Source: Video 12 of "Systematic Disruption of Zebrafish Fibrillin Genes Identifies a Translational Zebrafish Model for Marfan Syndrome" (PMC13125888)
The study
Fibrillins are extracellular matrix proteins; fibrillin defects in people cause Marfan syndrome. The authors disrupted the three zebrafish fibrillin genes with CRISPR/Cas9 and examined the heart and blood vessels of embryos, larvae and adults.

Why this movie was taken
It belongs to a set on vessel and heart integrity in animals lacking fibrillin-3. It most likely shows the tail of a living fbn3-/- Tg(globin:GFP) embryo at 3 days postfertilization, with a wild-type tail filmed for comparison in Video 11. Erythrocytes carry GFP (green). Single fluorescence panel, no printed labels, clock or scale bar; frame interval and scale are not given. Unsure: the file number alone would suggest Video 4 (a Tg(kdrl:GFP) fbn3-/- caudal vein, endothelial cells green, in 1% DMSO), but the frames look more like labelled blood cells. The Video 12 title says fbn3-/-, while its description says wild-type.

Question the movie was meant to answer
Where are the GFP-labelled erythrocytes in the tail, and how, if at all, do they move over time?

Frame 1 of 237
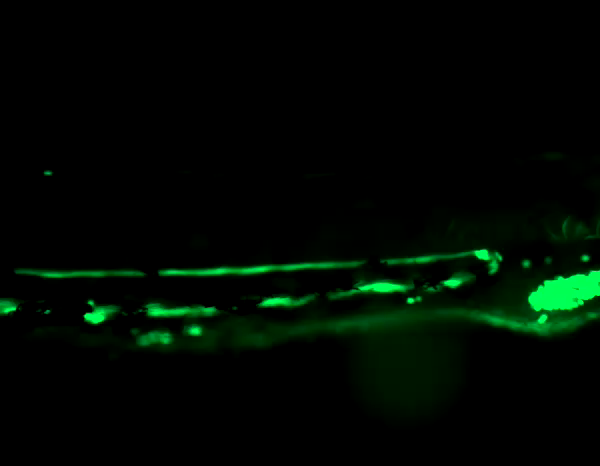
The system is the circulation of a zebrafish tail, probably at 3 days and fbn3-/-, although the genotype labelling is inconsistent. Normally the heart drives erythrocytes tailward along the caudal artery; they turn near the tail tip and return through the wider, lower-pressure caudal vein and its plexus. Thin endothelium lines these vessels, supported by matrix. Fibrillins form microfibrils in that matrix, so their loss could plausibly weaken or distort the vessel wall. The test is whether globin:GFP erythrocytes stay in vessels and keep moving.

Erythrocytes occupy a narrow, nearly straight upper line, probably the caudal artery, and uneven clusters along the ventral path expected for the vein. The artery-like line ends in a small bright hook, which may be the turn into the vein; if so, the tail tip lies just beyond. There, a large, dense mass of labelled cells with a few isolated cells nearby suggests pooling, either in a dilated vessel or outside one after a bleed. Vessel walls are unlabelled, so I cannot yet separate these.

The smooth arterial streak could be flowing cells blurred during exposure or a packed, stalled column. Its short gaps could be cell-free plasma or overlying pigment cells. Motion will decide.

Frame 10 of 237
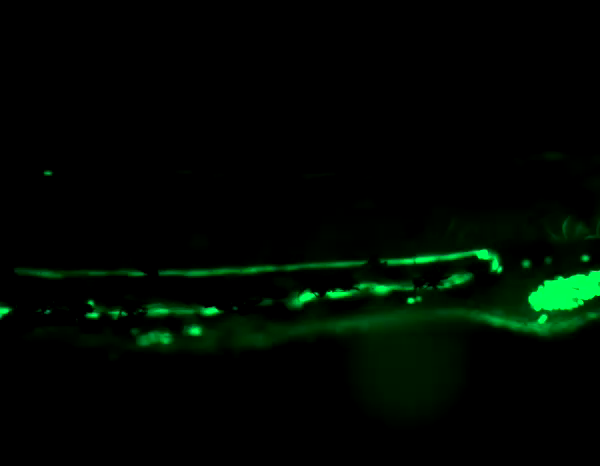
The blood is circulating, and the lower vessel behaves as the caudal vein. A dense group of erythrocytes there slides away from the hook, covering about half as much ground again in its first step as in each of the next two, while another follows behind it. That fits headward venous return if the hook is the artery-to-vein turn. The hook itself keeps changing shape as cells occupy different parts of it, so the turn is probably open.

Brightness also shifts along the artery, favouring a moving stream of blurred cells over a stalled column. Arterial patterns too seem to advance farthest at the start of the interval, so flow may be uneven in time in both vessels. Its two main gaps stay fixed while the signal around them changes, so overlying pigment is more likely than cell-free plasma.

The large mass beyond the turn, its isolated neighbours and the cells below the vein hold their positions. The mass therefore appears cut off from the main flow, as a bleed or stagnant pocket would be, but its saturated signal could hide internal movement. The ventral cells may be lodged in the venous plexus.

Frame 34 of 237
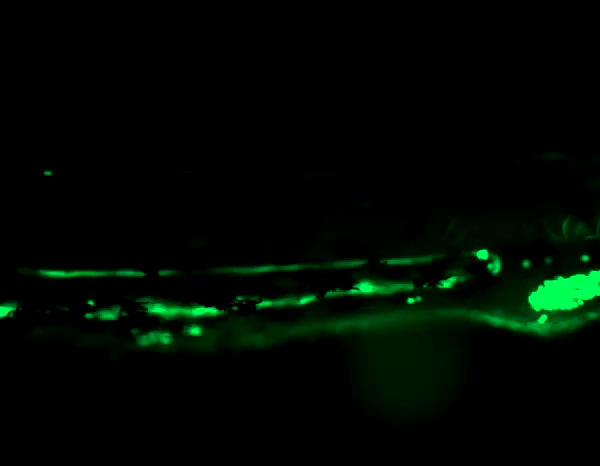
Erythrocytes keep reaching the tail turn, but unevenly. The hook filled early in this interval and then thinned, and by the end the last stretch of artery before it is nearly dark. New dark stretches came and went along the artery while the two fixed gaps stayed put, so these are probably cell-poor plasma passing between trains of cells. That further supports flow over a packed, stalled column. Changing cell clusters just past the turn and along the vein show that venous return also continues.

One compact, round signal stays at the bend even as the cells around it clear. It could be one or more erythrocytes caught there, or a short vessel segment seen end-on with cells passing through; the rest of the turn is not blocked.

The large mass beyond the turn, its outlying cells and the ventral clusters have not visibly moved or grown. That argues against rapid ongoing leakage, but an older bleed and a stagnant pocket both remain possible.

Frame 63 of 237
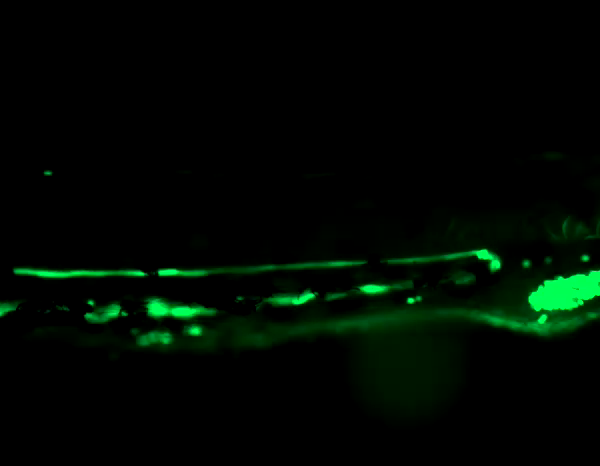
Circulation through the tail continues without a lasting interruption, and arterial flow speeds up and slows down rhythmically. Erythrocyte patterns made steps roughly twice as long as usual in the images after frames 40, 51 and 60, about every 10 frames, as heartbeats would produce; without the frame interval a rate cannot be given. The last stretch of artery, nearly dark before, has refilled right up to the turn, so that emptying was a passing cell-poor stretch rather than a block. Other such stretches opened and closed along the artery, probably reflecting uneven cell spacing carried by this pulsing flow.

The compact signal at the bend stays bright even when the artery just before it darkens and the limb beyond thins. This now favours one or more lodged erythrocytes over a vessel segment seen end-on, with other cells squeezing past.

In the vein, cell groups keep changing shape, while one small spot on its upper edge stays put, probably another held cell. Broader, lumpier venous clusters fit slower flow in a wider, branching channel. The large mass and ventral clusters show no visible exchange with this stream, so they still look isolated from it.

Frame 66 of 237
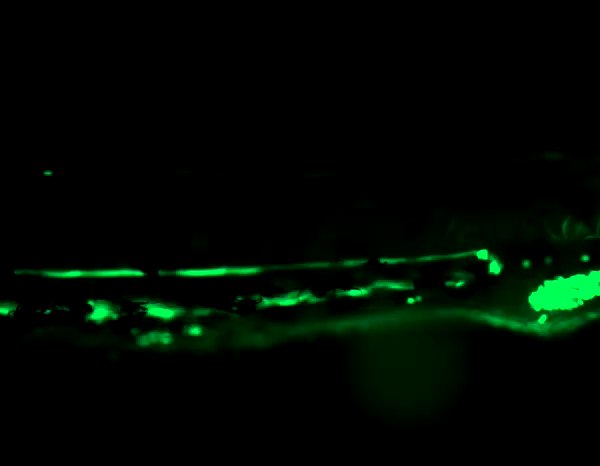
Blood keeps moving in opposite directions through the two vessels, now with clearer support on the arterial side. Just past the fixed gap nearer the head, the dense erythrocyte train has been replaced by a sparser stretch, while strong signal now reaches farther toward the tail. The simplest reading is one train carried tailward, although single cells cannot be matched. A cell-poor stretch also appears at the headward end, so delivery remains uneven.

In the vein, several dense groups lie farther headward, consistent with return flow. If these are the same groups, they travelled less far than the arterial train's front, as expected in a wider, lower-pressure vessel.

At the bend, the signal has separated into the persistent compact spot and a second one just beyond it. The second could be cells slowing in the turn or another held cell. The large mass and ventral clusters have not changed.

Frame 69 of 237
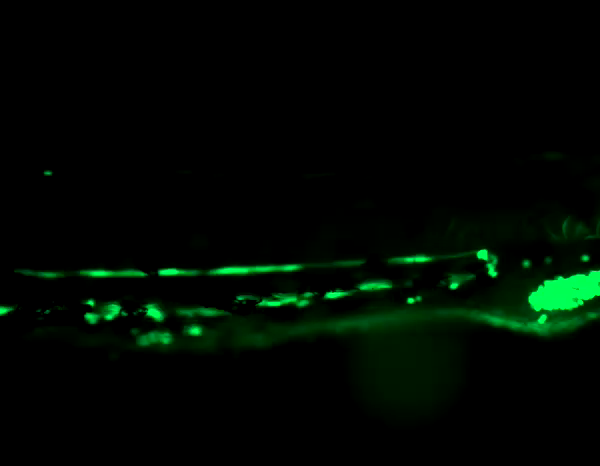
Arterial flow can now be read from both ends of one erythrocyte train. Its leading edge and its trailing edge, followed by a cell-poor stretch, have moved tailward by similar distances, so the train travels as a unit. It covered less ground than in the previous interval, as between two pulses. It remains interrupted at the fixed gap, which fits cells passing beneath pigment. Beyond the second gap, a brighter group now occupies the last part of the artery, so cells are still being delivered toward the turn.

In the vein, cell groups have shifted headward by roughly two-fifths of the arterial displacement, strengthening the case for slower venous return. Nearer the head, a compact group has broken into separate pieces around dark areas. Cells may be dividing among plexus channels, or pigment may be hiding parts of one stream.

At the bend, the persistent spot remains, but the second has narrowed and fragmented, favouring cells in transit over another lodged cell. The large mass and ventral clusters have not visibly changed.

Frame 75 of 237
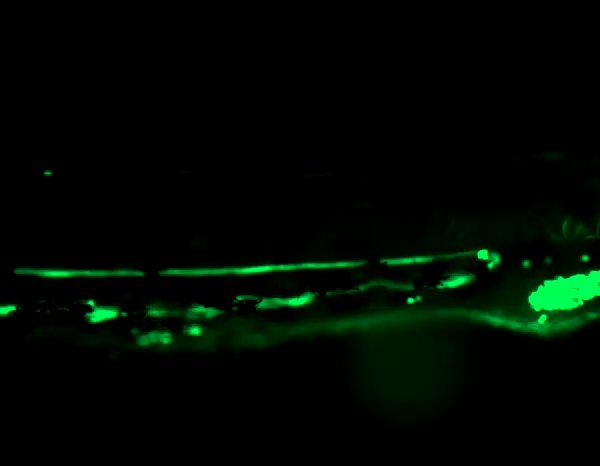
The erythrocytes can now be followed through the last stage of the circuit. The group that had entered the final stretch of artery advanced to the bend, and a new group then replaced it. The lumpy chain just beyond the bend thinned to a faint arc while the first part of the vein filled with a larger cluster. The simplest reading is that cells cleared the turn and entered the vein, which supports transit for the second signal there; the compact spot alone stays in place.

Upstream, the artery's patches have merged into an almost continuous line, broken mainly at the two fixed gaps. Arterial cells advanced about twice as far in the second half of the interval as in the first, as in a fresh pulse from the heart, so faster flow probably helped to blend the patches; the line is also bright, so it carries many cells.

In the vein, a sparse stretch now follows dense groups headward, so its supply varies too. Nearer the head, separate pieces have regrouped while the dark speckled areas stay fixed, favouring pigment masking over division among plexus channels. The large mass and ventral clusters are unchanged.

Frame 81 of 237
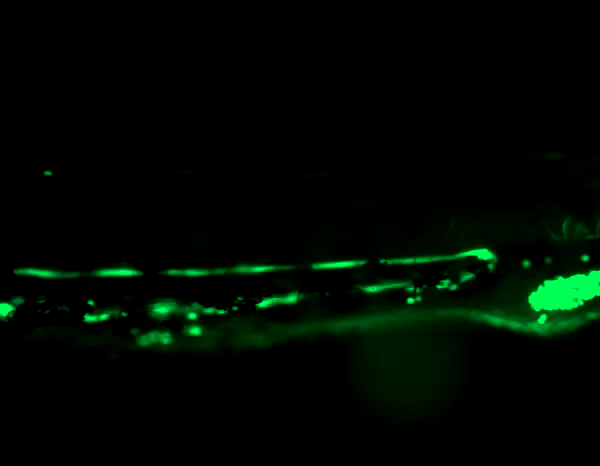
Erythrocytes again travel down the artery as separate trains, with cell-poor plasma between them, and the arterial stream has slowed. The nearly continuous line has broken up: a dense group near the head slid tailward to the first fixed gap, and the rear of a longer train farther along advanced by about the same distance. Each covered similar ground in successive views, but only about half the step that ended the last interval. This looks like the slow phase between two heartbeats, and the earlier continuous line belonged to a faster one.

The last arterial group has reached the bend and merged with the compact spot, so I cannot tell whether that spot is still lodged. The limb just beyond is sparse; cells may be briefly crowding at the turn.

In the vein, the cluster that entered after the turn has thinned while the next stretch headward filled, continuing the circuit. Venous groups moved headward by about half the arterial displacement overall, more in the first half than in the second, so a weaker pulse may reach the vein a little after the artery. The large mass and ventral clusters remain unchanged.

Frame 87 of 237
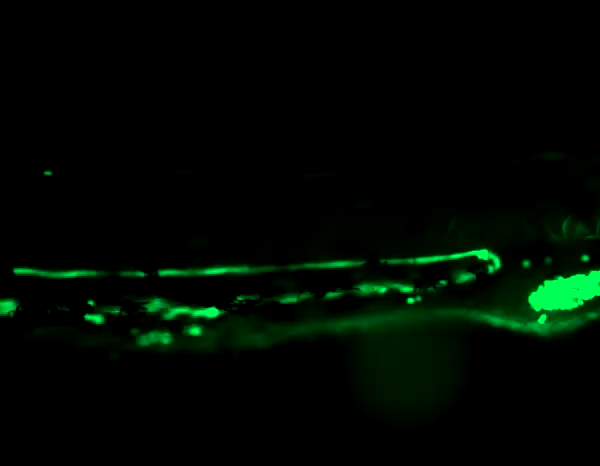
The group of erythrocytes crowded at the bend has gone round it. Its signal first bulged into the limb beyond, then thinned to a narrow arc as another arterial group came up behind. The compact spot is distinct again at its old position, so it probably is one or more held cells, and the crowding was brief rather than a block.

Upstream, the arterial trains briefly blended into an even line before a cell-poor stretch opened just headward of the first fixed gap. Arterial patterns made a long step as they blended and a shorter one afterward, so a pulse of fast flow blurring the cells is now the likelier cause; the blending itself leaves that step's length uncertain.

In the vein, the dense mid-tail group thinned while a bright cluster built up farther headward, probably the same cells returning. A round signal there that had looked separate merged into this stream, so it was probably not a fixed cell. The large mass and lower ventral clusters still show no exchange with the flow.

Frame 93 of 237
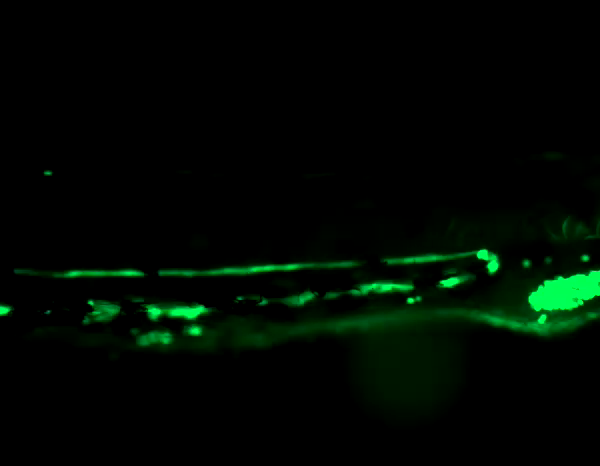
Arterial flow is in a slow phase, and venous return is slow with it. The artery still carries erythrocytes tailward: one train, followed by a dimmer, cell-poor stretch, slid until its front reached the first fixed gap, and a brighter group beyond that gap advanced too, slightly less in the second half of the interval. Both steps are short, as expected late in a heartbeat.

In the vein, the first cluster after the bend gathered and moved headward. A dense group nearer the head covered about two-fifths of the arterial displacement, so the two vessels kept much the same ratio while both slowed. Farther headward, compact pieces gave way to a broad, dim wedge of cells, probably spreading across a wide channel; one small spot at its upper edge did not move.

At the bend, the arc filled, then condensed into a second round spot beside the persistent one. A similar spot came and went earlier, suggesting cells repeatedly crowd there. The large mass and ventral clusters are unchanged.

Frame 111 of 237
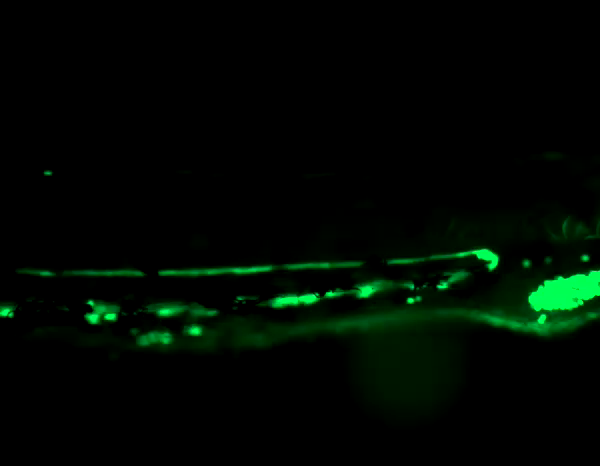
The circulation completes more of its loop here, with arterial speed pulsing as the supply of cells varies. The erythrocyte train that had reached the first fixed gap jumped past it in one long step, then advanced in two shorter ones, leaving a cell-poor stretch behind. Cells therefore pass through that gap, further supporting overlying pigment. The artery then evened out, as before, and a second long step fell within this even period, so faster flow blurring the cells probably contributed. Denser and sparser stretches returned afterward.

In the vein, the dense group nearer the head moved headward at roughly a third of the arterial pace, then loosened. A compact group emerged beside a fixed dark patch and followed. Farther tailward, another dense cluster has built up while the first stretch after the bend has thinned.

At the bend, the second spot dispersed before a new arterial group arrived and filled the curve, confirming it as transient crowding. The persistent spot is again hidden in that signal. The large mass and lower ventral clusters remain unchanged.

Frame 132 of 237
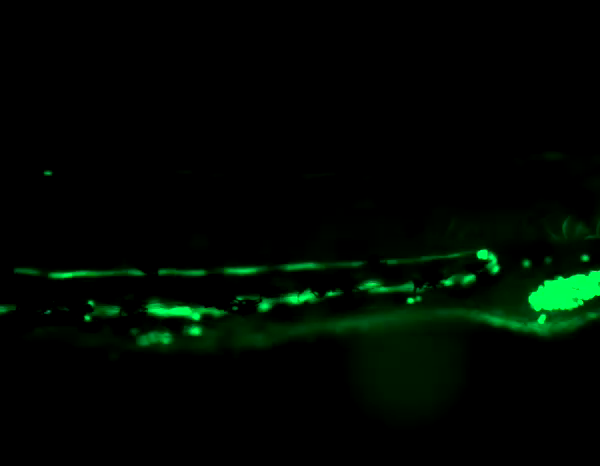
Venous return now passes the dark speckled patch in mid-tail. The dense erythrocyte group crept up to the patch's tailward edge and shrank there. Thin bright pieces then appeared on the headward side, and a compact dense group formed there and stretched out headward. These are probably the same cells, and since the patch never moved, pigment over an open vein remains the best explanation, although slowing in a narrowed or branched segment could add to the bunching.

The artery went from a long, even train to a sparse stretch that moved tailward, then to several short trains separated by plasma. Supply is therefore still uneven, and the final stretch before the turn has thinned.

At the bend, the crowded cells drained into the limb beyond, leaving a beaded chain while the first part of the vein refilled. The compact spot is distinct again in its old place, strengthening the case for held cells that do not block flow. The large mass and ventral clusters remain unchanged.

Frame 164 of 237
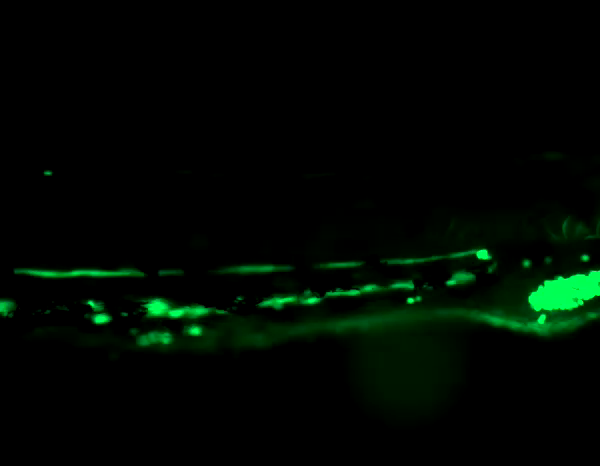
The circuit keeps running, and the bend shows most clearly that its fixed cells do not block it. Arriving erythrocytes filled the curve, then drained until the limb beyond was almost dark while a dense cluster occupied the first part of the vein. The compact spot remains alone, strengthening the case for one or more held cells with open lumen beside them.

In the artery, a nearly even train gave way to a cell-poor stretch, followed by a dense train whose front emerged beyond the first fixed gap. Arterial speed rose and fell about three times, roughly every 10 frames, and the gap was crossed in a slower phase. The cell-poor stretch is therefore uneven supply, not a pause in flow.

In the vein toward the head, groups repeatedly gathered beside a dark area and reappeared headward of it. Between passages they spread into upper and lower strands, then regrouped, so the channel is probably wide or locally branched; my preference for pigment alone was too simple there. One small spot on its upper edge stayed put.

The large mass and lower ventral clusters remain unchanged, with no visible exchange.

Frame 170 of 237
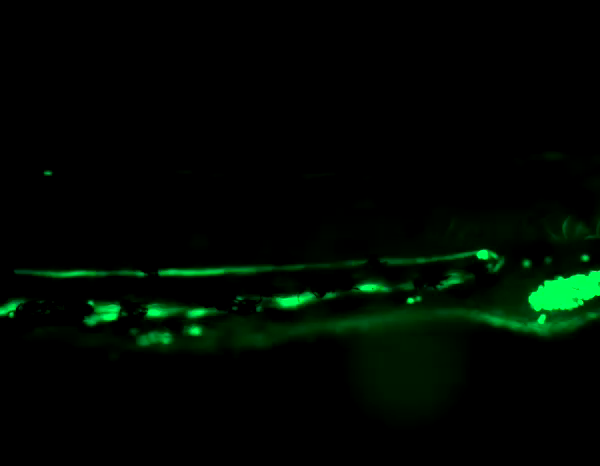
The heart has sent another dense erythrocyte train through the artery. Its front advanced tailward past the first fixed gap in both halves of the interval, more than half as far again in the second, as a new pulse began. A dimmer, cell-poorer stretch followed on the headward side. Farther tailward, the short trains blended into a faint, nearly continuous line; cells spreading out or blurring in faster flow could both do this.

In the vein, the dense group beside the headward dark patch shrank as fragments, then a broad group, appeared on its other side. The patch did not move, so the cells probably passed beneath pigment. Two compact groups followed headward at about a third of the arterial pace, also stepping farther in the second half. Arterial and venous speed therefore rose together and kept nearly the same ratio.

At the bend, erythrocytes refilled the limb beyond the persistent spot, which stayed put, while the cluster at the start of the vein loosened. The large mass and lower ventral clusters did not change, so they still show no exchange with the passing blood.

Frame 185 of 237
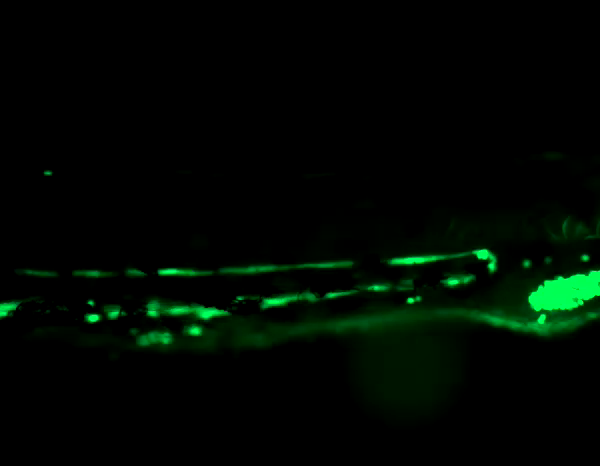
The heart's output still reaches the tail tip, and the dense arterial train from the last note probably completed its run there. Its brightest group crossed mid-artery, with the two longest steps coming in the middle of the interval, and strong signal then appeared beyond the second fixed gap, leading up to the bend. A later group met the first fixed gap and reappeared just past it at ordinary pace. By the end the artery carries several short trains with cell-poor plasma between them, so flow continues while cell supply stays uneven.

The mid-tail vein again ran at about a third of the arterial pace. Nearer the head, compact pieces moved more slowly still, at roughly a fifth, so venous speed differs from place to place, perhaps because the channel widens or divides. One broad group there loosened into separate clumps in upper and lower parts of the channel, while the small spot on its upper edge stayed put.

At the bend, erythrocytes filled the limb beyond the persistent spot, and the start of the vein thinned and then refilled, so the turn remains open. The large mass and lower ventral clusters have not visibly changed.

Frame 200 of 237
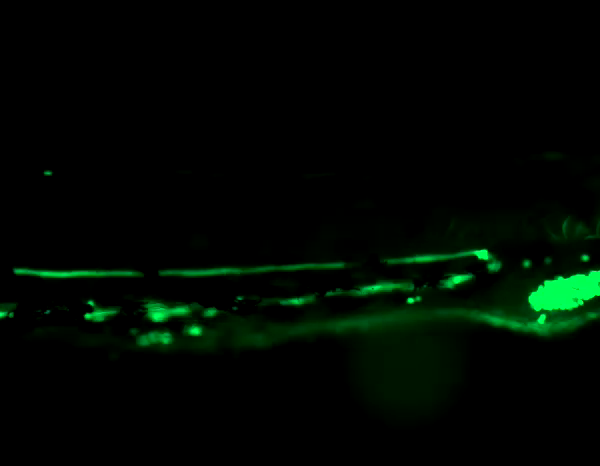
The tail artery is now more evenly filled with erythrocytes. The short trains gave way to longer ones: one crossed mid-artery to the second fixed gap while another followed through the first, and their spaces then closed into an almost unbroken line. It also dimmed in mid-artery, and the patterns stepped far as it formed, so faster flow blurring the cells is at least as likely as fuller supply.

Venous return shows the same passage beneath the mid-tail dark patch twice. A group crept to the patch's tailward edge and shrank, and small clumps then emerged headward; a second group followed it. Beyond the patch, a dense group moved headward and broadened, covering roughly a quarter of the arterial displacement. Its largest step came together with a long arterial one, so some of the arterial pulse may reach the vein.

At the bend, cells condensed briefly into a second round spot and drained to a faint remnant, while the persistent spot stayed. The large mass and ventral clusters are unchanged.

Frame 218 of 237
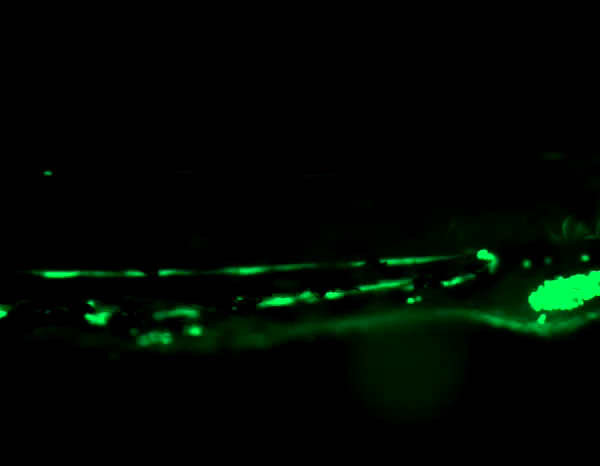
Arterial supply and venous return both continue, with the arterial pace clearly pulsing. Two successive erythrocyte trains passed the first fixed gap, and their steps varied about twofold between views, shortest near frames 203-206 and 215-218 and longest near 209-212. The first train's front ran farther ahead than its core, so the train lengthened. Cells spreading apart and short pulses of speed therefore both probably help the artery to even out.

In the vein, two groups in turn emerged headward of the mid-tail dark patch and moved away at about a third of the arterial pace, with much smaller changes in speed. Another dense group has built up on the patch's tailward side, so cells probably still bunch there before passing.

At the bend, erythrocytes filled the limb, drained as a cluster gathered at the start of the vein, then refilled it around the persistent spot. The large mass and ventral clusters are unchanged.

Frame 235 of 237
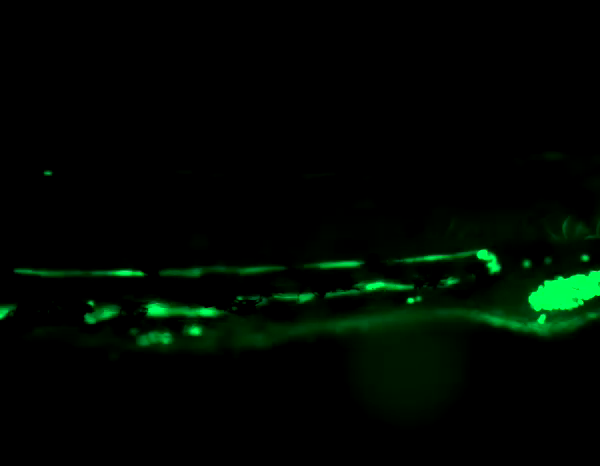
The heart keeps erythrocytes circulating through the tail to the end of the movie. The artery's short trains merged into longer ones, separated again, merged into a dim, even line, and then a fresh dense group advanced tailward to the first fixed gap. A new cell-poor stretch opened in mid-artery, so supply still varies.

Toward the head, the venous group beyond the dark patch drained almost to fragments, then refilled as cells appeared on the patch's headward side. Meanwhile a dense column built up behind it and its brightest part crept to the patch edge, again slower than the artery. The small upper spot stayed put.

At the bend, erythrocytes filled the limb, drained and returned around the persistent spot, while the vein's start finally thinned.

The large mass and ventral clusters never visibly exchanged with this flow. They probably represent an older bleed or stagnant pools, but without labelled walls or the wild-type tail, neither leakage nor a fibrillin-3 effect can be established here.

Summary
The heart pushes erythrocytes tailward through the caudal artery; they turn near the tail tip and return headward through the caudal vein. This loop ran throughout the movie (frames 1–237; real time unknown). Arterial flow pulsed: steps were nearly twice as long in the fast phase as in the slow one, about every 10.5 frames, which is probably the heartbeat. Venous flow pulsed more weakly at the same rhythm, peaking slightly later, and averaged about a third of arterial displacement. Arterial cells came as trains separated by cell-poor plasma (frames 66–69, 81, 235) that did not keep this rhythm, so uneven cell spacing explains them better than one train per beat. Trains reappeared beyond two fixed gaps, probably overlying pigment. At the turn, cells crowded and drained repeatedly (frames 75–87, 93–132, 164) around one persistent compact spot, probably held cells. Venous groups bunched at dark patches and emerged headward (frames 132, 200, 218). A large mass beyond the turn, its isolated neighbours and the lower ventral clusters stayed unchanged. They are probably an older bleed or stagnant pools.

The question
The movie answers this partly. Labelled erythrocytes occupy the artery, the turn and the vein, and also a static mass beyond the turn with scattered cells and ventral clusters. Opposite flow is clear: arterial trains moved tailward (frames 66–69, 93–111, 170), venous groups headward (frames 10, 69, 218), and cells passed through the turn (frames 75–87, 164). Pulsing in both vessels with slower venous flow is physiologically plausible: a model of the normal 2-day trunk drives both vessels with pulsatile flow and finds higher pressure and wall shear stress in the artery (PMC10721208). The mass did not grow or dim, though saturation could hide movement inside it. Another labelled tail from this set, probably the wild type, has a narrowing loop running toward the tip and only small static groups of cells, without such a mass; cells also move there in thin vessels dorsal to the artery, where none are visible here. That makes the mass look abnormal, but it is one animal of uncertain genotype, perhaps at another stage. Without labelled walls I cannot tell bleeding from pooling. Without a scale or interval, true speeds and heart rate are unavailable, and no fibrillin-3 effect can be assigned.

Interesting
1. Erythrocytes appear held at the artery-to-vein turn while flow continues. The spot stays in place when cells around it clear (frames 87, 164, 170). Adhesion, a small clot or a wall pouch could hold them. I am fairly confident that it persists, but unsure why. Imaging with kdrl-labelled endothelium and a thrombocyte marker would separate these.

2. The large mass sits beside an open circuit without growing, suggesting a sealed older bleed or a cut-off vessel pocket. The ventral clusters could be leaked cells, or cells stranded as the caudal vein is pruned from its ventral plexus, a normal process in which the lower branch loses flow (PMC8318303). I am confident only that both look static. Injected fluorescent dextran, endothelial labelling and earlier time-lapse could separate these.

3. The arterial rhythm appears in both halves of the movie and on both sides of the first fixed gap, so I am confident of it. Only three or four different images cover each cycle, so a faster true rhythm could be undersampled. Faster imaging with simultaneous heart recording, in mutants and wild-type siblings, would show whether the pulse weakens abnormally between artery and vein.

